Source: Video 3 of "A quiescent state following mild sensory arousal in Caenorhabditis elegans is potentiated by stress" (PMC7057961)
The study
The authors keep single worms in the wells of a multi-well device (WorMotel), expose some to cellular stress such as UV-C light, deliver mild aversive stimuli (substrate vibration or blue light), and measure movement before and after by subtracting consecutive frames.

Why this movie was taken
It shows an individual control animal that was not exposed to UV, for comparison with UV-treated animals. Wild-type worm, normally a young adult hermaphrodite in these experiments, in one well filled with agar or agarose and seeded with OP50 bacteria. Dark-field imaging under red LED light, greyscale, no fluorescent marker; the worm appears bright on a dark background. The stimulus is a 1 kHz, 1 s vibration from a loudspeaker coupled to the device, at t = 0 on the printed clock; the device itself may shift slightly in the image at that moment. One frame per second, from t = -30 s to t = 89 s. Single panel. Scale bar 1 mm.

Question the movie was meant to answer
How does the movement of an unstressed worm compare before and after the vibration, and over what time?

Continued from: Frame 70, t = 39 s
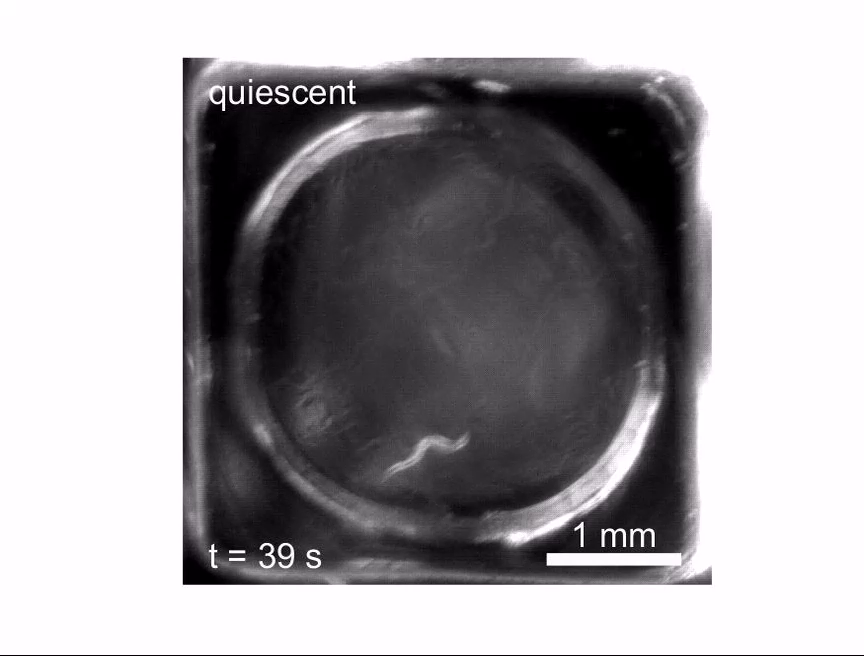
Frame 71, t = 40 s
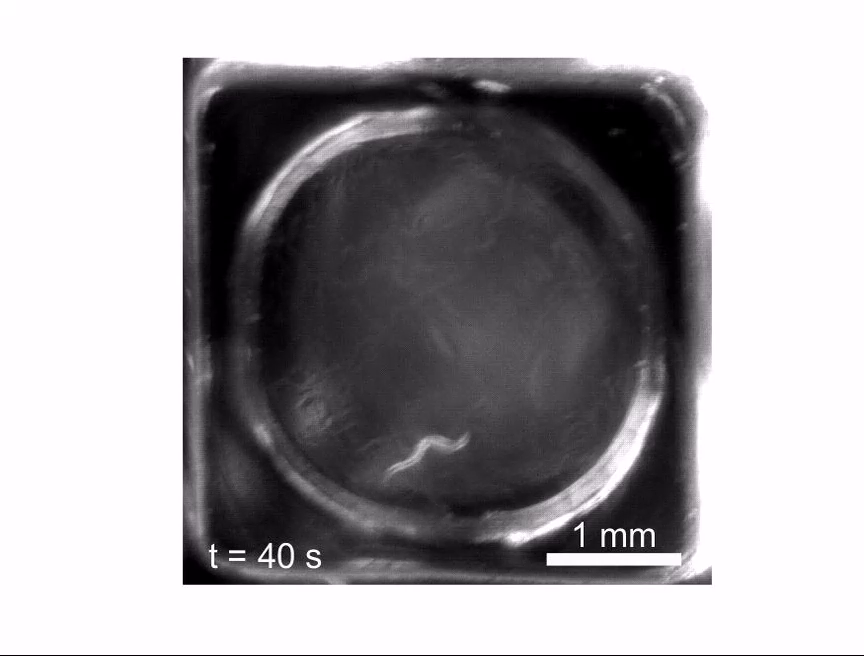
The worm keeps its posture, with the midbody bends in place on the agar and no wave travelling through them, so the motor circuit has not yet restarted crawling. The wall-side tip changes faintly, by at most a few hundredths of a millimetre, which may be a first local muscle twitch at that end.

The "quiescent" label disappears, ending a second still phase of about 4 s. Since the score appears to compare each frame with the next, the lapse points to movement in the coming second rather than to the faint twitch seen here. A movement of the ends over a still midbody would lean toward dwelling on food rather than renewed suppression; a slide of the whole body would show the locomotor circuit itself switching back on.

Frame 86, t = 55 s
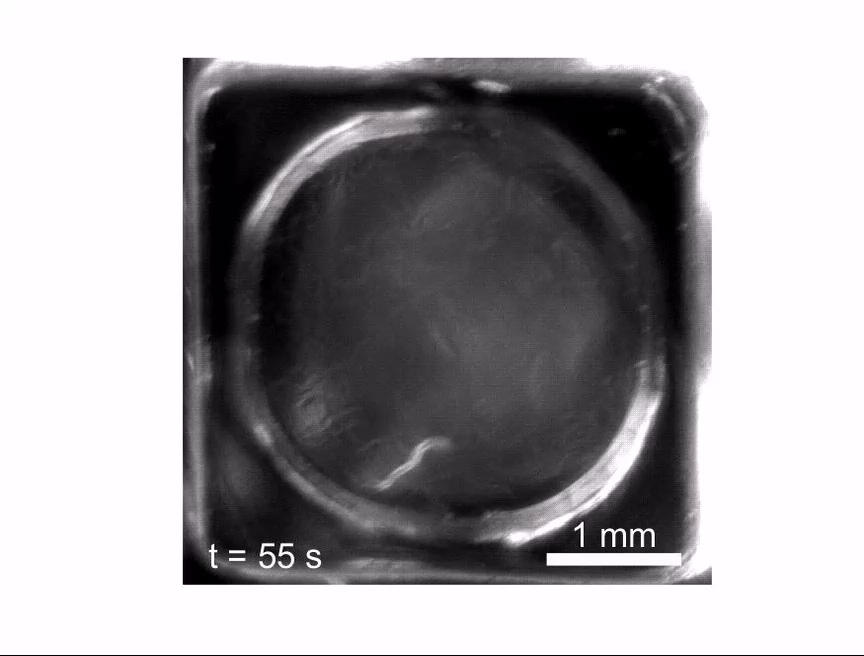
The worm leaves its brief second pause by backing inward, then turns to slow travel toward the wall, so the locomotor circuit switches direction without a new stimulus. From 40 to 43 s the body slides inward by about 0.08 mm: the wall-side tip is drawn in by about 0.1 mm while the inner end curls more strongly. The wall-side end then swings sideways by 45-48 s, hooks back toward the wall by 50 s and has reached nearest the wall by about 51 s. Meanwhile the inner end uncurls and is drawn in by about 0.2 mm, the body following the wall-side end. Little further travel follows by 55 s.

This exploratory swinging, followed by body travel in its direction, again favours a wall-side head, and so a short reversal followed by forward travel. AVA-biased drive, SMD/RMD head motor neurons and then AVB/PVC-biased forward drive would probably account for it. Net progress is only about 0.15 mm in 15 s, so this resembles dwelling on food, with no sign of lasting suppression or sustained escape.

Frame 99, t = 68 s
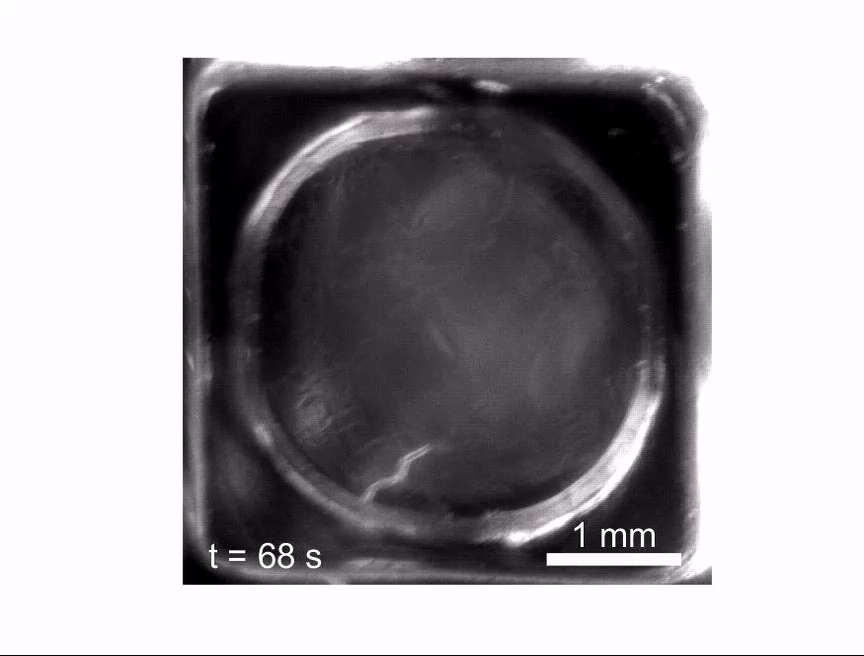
The worm crawls slowly toward the well wall, then nearly stops there, so its motor circuit is again giving a short forward push. Little happens until 57 s. Between 57 and 62 s the wall-side end bends one way, then the other, and advances about 0.13 mm, while the inner end loses its hook and is drawn in by a similar distance. The bend first made at the wall-side end by 59 s then lies farther back along the body, as expected if head bends become a forward-crawling wave. This strengthens the case for a wall-side head and a vibration-evoked reversal, without proving either.

After 62 s that end retracts slightly and swings again by 68 s with little net travel. Contact with the edge might halt it through nose-touch neurons such as ASH or FLP, but dwelling would look similar. At about 0.03 mm/s, this travel is several times slower than the evoked burst, suggesting ordinary intermittent movement on food rather than continued escape.

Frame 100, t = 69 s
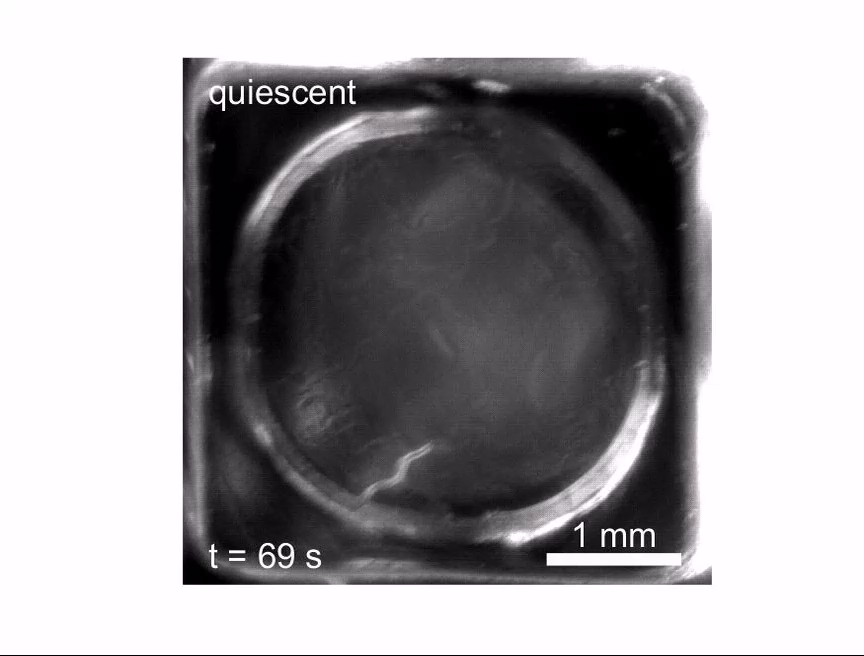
The worm is coming to rest at the well wall, ending its short forward push. From 68 to 69 s it still makes a small movement: the whole body slips inward by about 0.02 mm and the wall-side end shifts slightly sideways against the bright rim. No full wave travels along the body-wall muscle. The "quiescent" label returns, and since it compares each frame with the next, it says that the worm stops now rather than during the second just past.

This is at least the third labelled pause since the vibration, and the worm has moved spontaneously between them, so intermittent drive on food explains it more simply than a renewed post-vibration suppression more than a minute after the stimulus. Contact with the wall, perhaps through nose-touch neurons, could also have halted the push, but a slip this small is no clear avoidance reversal. The duration of the pause and any end movements will help separate dwelling from a longer quiet bout.

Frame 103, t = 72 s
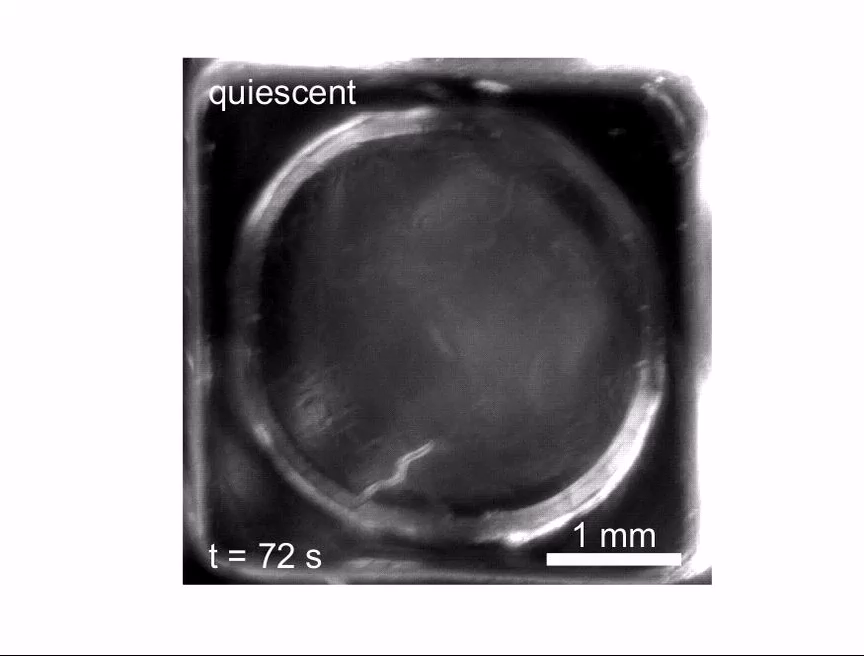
The worm stays at rest against the well wall for three more seconds. The midbody bends and the inner end keep their places, any shift of the wall-side tip is too small to resolve, and the "quiescent" label holds throughout. Neither forward nor reversal drive is therefore producing a travelling wave in the body-wall muscle.

The absence of any reversal beyond the tiny slip at 69 s makes a nose-touch avoidance response less likely as the reason for stopping. In other work, ASH and FLP activation usually triggers a prompt reversal, although mere obstruction by the wall could still have ended the push. The pause is so far similar in length to the one at 36-40 s and much shorter than the roughly 15 s stop after the vibration, so ordinary intermittent drive on food remains the simplest reading. The wall-side end is quieter than in the baseline, however, so a short spontaneous quiet bout is also possible. Pharyngeal pumping, which could help separate feeding from rest, cannot be resolved here.

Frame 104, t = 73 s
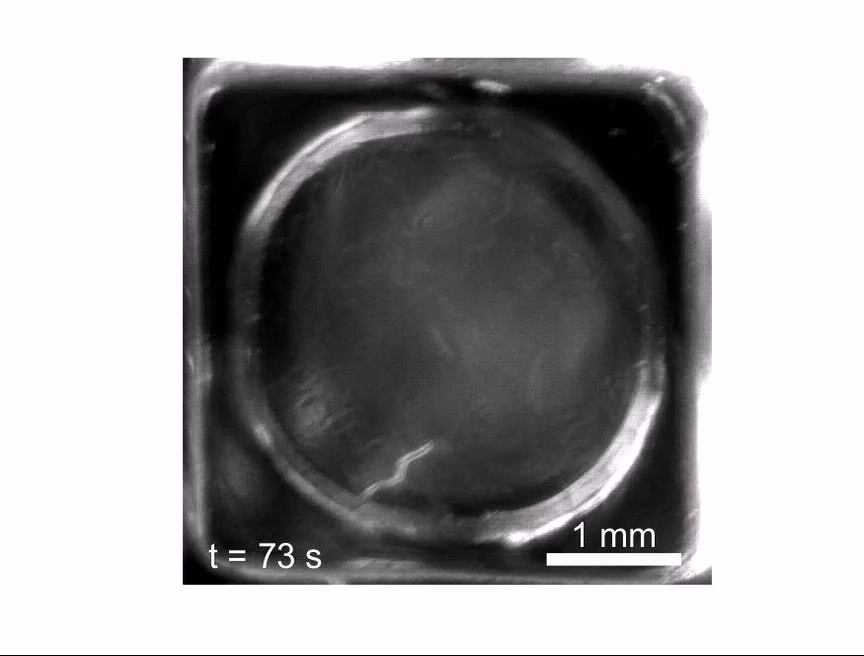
The worm keeps its posture against the well wall: the midbody bends and the inner end stay where they were, and the wall-side tip shows no shift against the bright rim. Neither forward nor reversal drive has yet restarted a wave in the body-wall muscle.

The "quiescent" label nevertheless lapses, ending a scored pause of about 4 s, much like the one at 36-40 s. Since the score compares each frame with the next, the lapse points to movement about to begin rather than to a hidden twitch in this second. Earlier lapses fit that: the one at 14 s came just before a faint slip, and those at 18 and 40 s before renewed travel. The lapse alone does not show how strongly the motor circuit is switching on. If travel or head swinging follows, another short pause in intermittent movement on food remains the simplest explanation.

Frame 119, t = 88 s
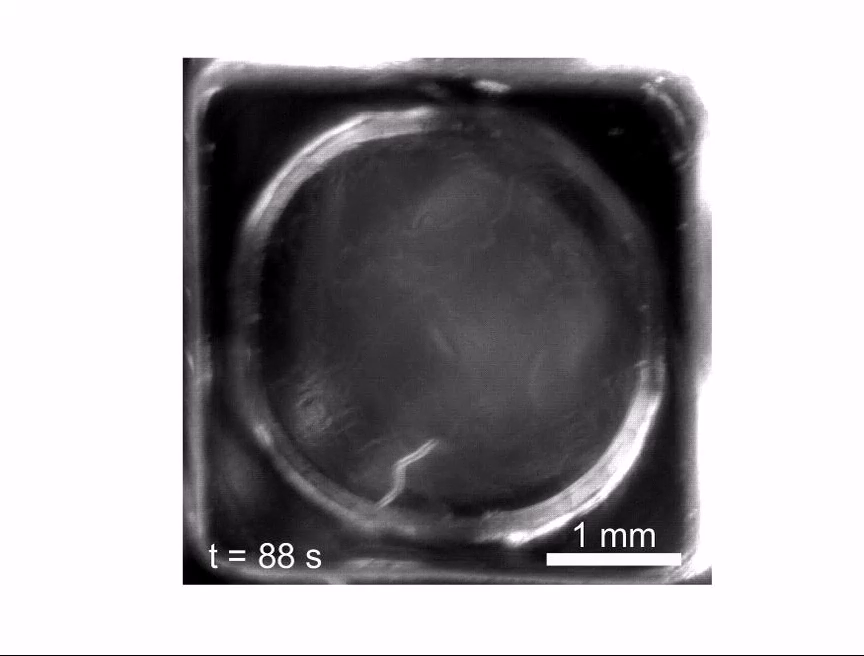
The worm ends its pause with a short reversal, then turns its likely head and crawls back to the wall, so its motor circuit switches direction spontaneously more than a minute after the vibration. Between 73 and 76 s the whole body backs inward by about 0.15-0.2 mm. By 78 s the wall-side end hooks sharply to a new side, and from 80 to 86 s it advances slowly, the inner end following, to meet the wall about 0.15-0.2 mm from its earlier contact. The hook becomes a bend farther back along the body; by 88 s travel has nearly stopped.

This back-up, reorient and advance sequence favours a wall-side head, and probably reflects AVA-biased drive, SMD/RMD head steering, then AVB-biased drive. The label lapse at 73 s therefore probably marked renewed activity. My argument against wall avoidance needs softening: the worm did back away, though several seconds late, which fits a spontaneous reversal better than a prompt ASH/FLP reflex. No lasting arousal or quiescence is evident.

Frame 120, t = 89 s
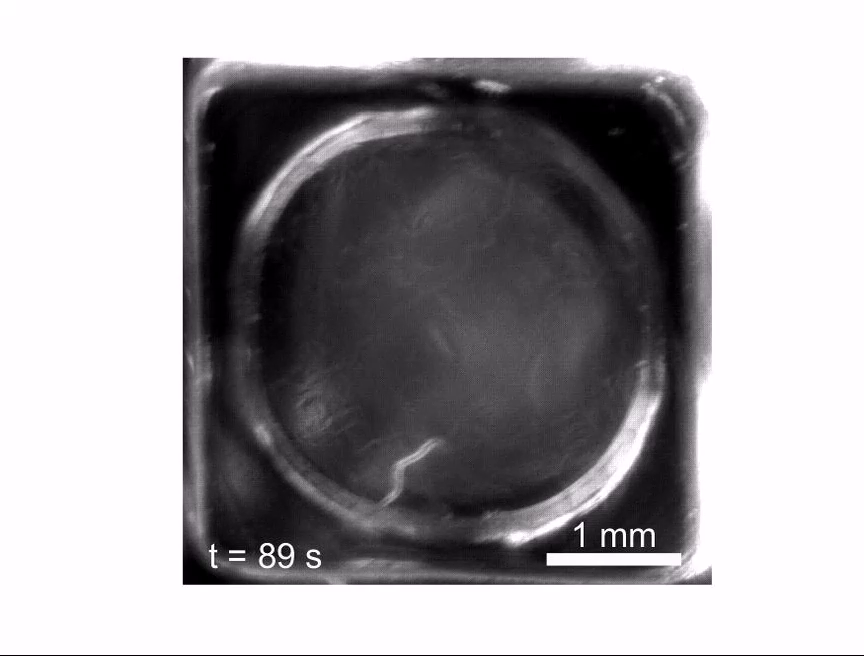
The worm makes one more small movement as the recording ends, so its motor circuit is still issuing brief commands rather than settling into rest. The inner end extends by about 0.04 mm and flattens into a slight new bend, while the wall-side tip draws back from the rim by a few hundredths of a millimetre and the midbody bends stay nearly fixed. No "quiescent" label appears. If the wall-side end is the head, this could be the start of another short AVA-biased reversal, but one second cannot establish it.

Across the movie, this unstressed worm went from head movements and slow slides of about 0.1 mm along its track, to about 2 s of fast travel at the vibration, then a pause of about 15 s broken only by a faint slip, then slow, intermittent movement resembling dwelling on food. That pattern suggests a transient response followed by spontaneous recovery. A single animal cannot show whether the pause was evoked, and its cause, RIS-type inhibition or a defensive freeze, remains untested.

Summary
The worm crawls when command interneurons drive cholinergic and GABAergic motor neurons to pass alternating bends along its body-wall muscle. From -30 to -2 s it stayed nearly in place, swinging its wall-side end and sliding slowly back and forth by about 0.1 mm, as in dwelling on food. At the vibration it travelled about 0.4 mm inward between -1 and 2 s, bends passing toward the trailing end, probably after touch receptor neurons recruited this circuit. By 3 s it had nearly stopped, and it stayed still until 18 s, holding a deep bend, except for a faint slip at 14-15 s. It shifted slightly by 20 s, then crawled back mainly at 26-30 s. Slow, intermittent movement followed, with scored pauses of about 4 s from 36 and 69 s and short spontaneous reversals at 34-36, 40-43 and 73-76 s. It returned to the wall by about 86 s and was still moving slightly at 89 s. The wall-side end swings more than the other and is dim over a pharynx-like length, so it is very probably the head and the burst a reversal, though the pharynx itself is not resolved.

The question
The movie answers partly. For this animal the time course is clear: low, slow movement before the vibration, travel much faster than at any other time from about -1 to 2 s, near-complete stillness from about 3 to 18 s, then intermittent movement through 89 s. The well's own tiny shift falls at -1 s, so the vibration may have begun just before the printed zero. The stillness is deeper than baseline, when something moved in every second, so movement rises and then falls below its earlier level before recovering. Another untreated worm from the same study kept moving after its response, so such a pause is possible without UV but not universal; a UV-treated one was still for longer, roughly 5 to 31 s. With one animal and one stimulus, this movie cannot prove that the pause was evoked, establish sleep, or measure any UV effect.

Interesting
The unstressed worm became still for about 15 s straight after its brief burst. This could be active suppression, perhaps through RIS and its peptide FLP-11, or a defensive freeze. I am confident of the stillness, unsure of the cause. Mock stimuli, RIS calcium imaging, *aptf-1* or *flp-11* mutants and arousal tests during the pause would separate these.

The worm held a deep bend throughout that pause. In other work, activating RIS stops locomotion within 1-2 s, freezes the bends and leaves muscle calcium sustained (PMC6736843), so the posture fits a RIS-type stop with muscle tone kept. Agar adhesion could also hold a relaxed body. Muscle calcium imaging, or body-length measurement at higher magnification, could tell.

After the pause the worm retraced part of its burst, consistent with switching from reversal to forward drive. My confidence is fairly good, because head identity is inferred from two independent signs. Higher-resolution imaging of the pharynx would confirm the head; AVA and AVB calcium imaging would test the switch, and *mec-4* mutants whether touch neurons triggered the burst.

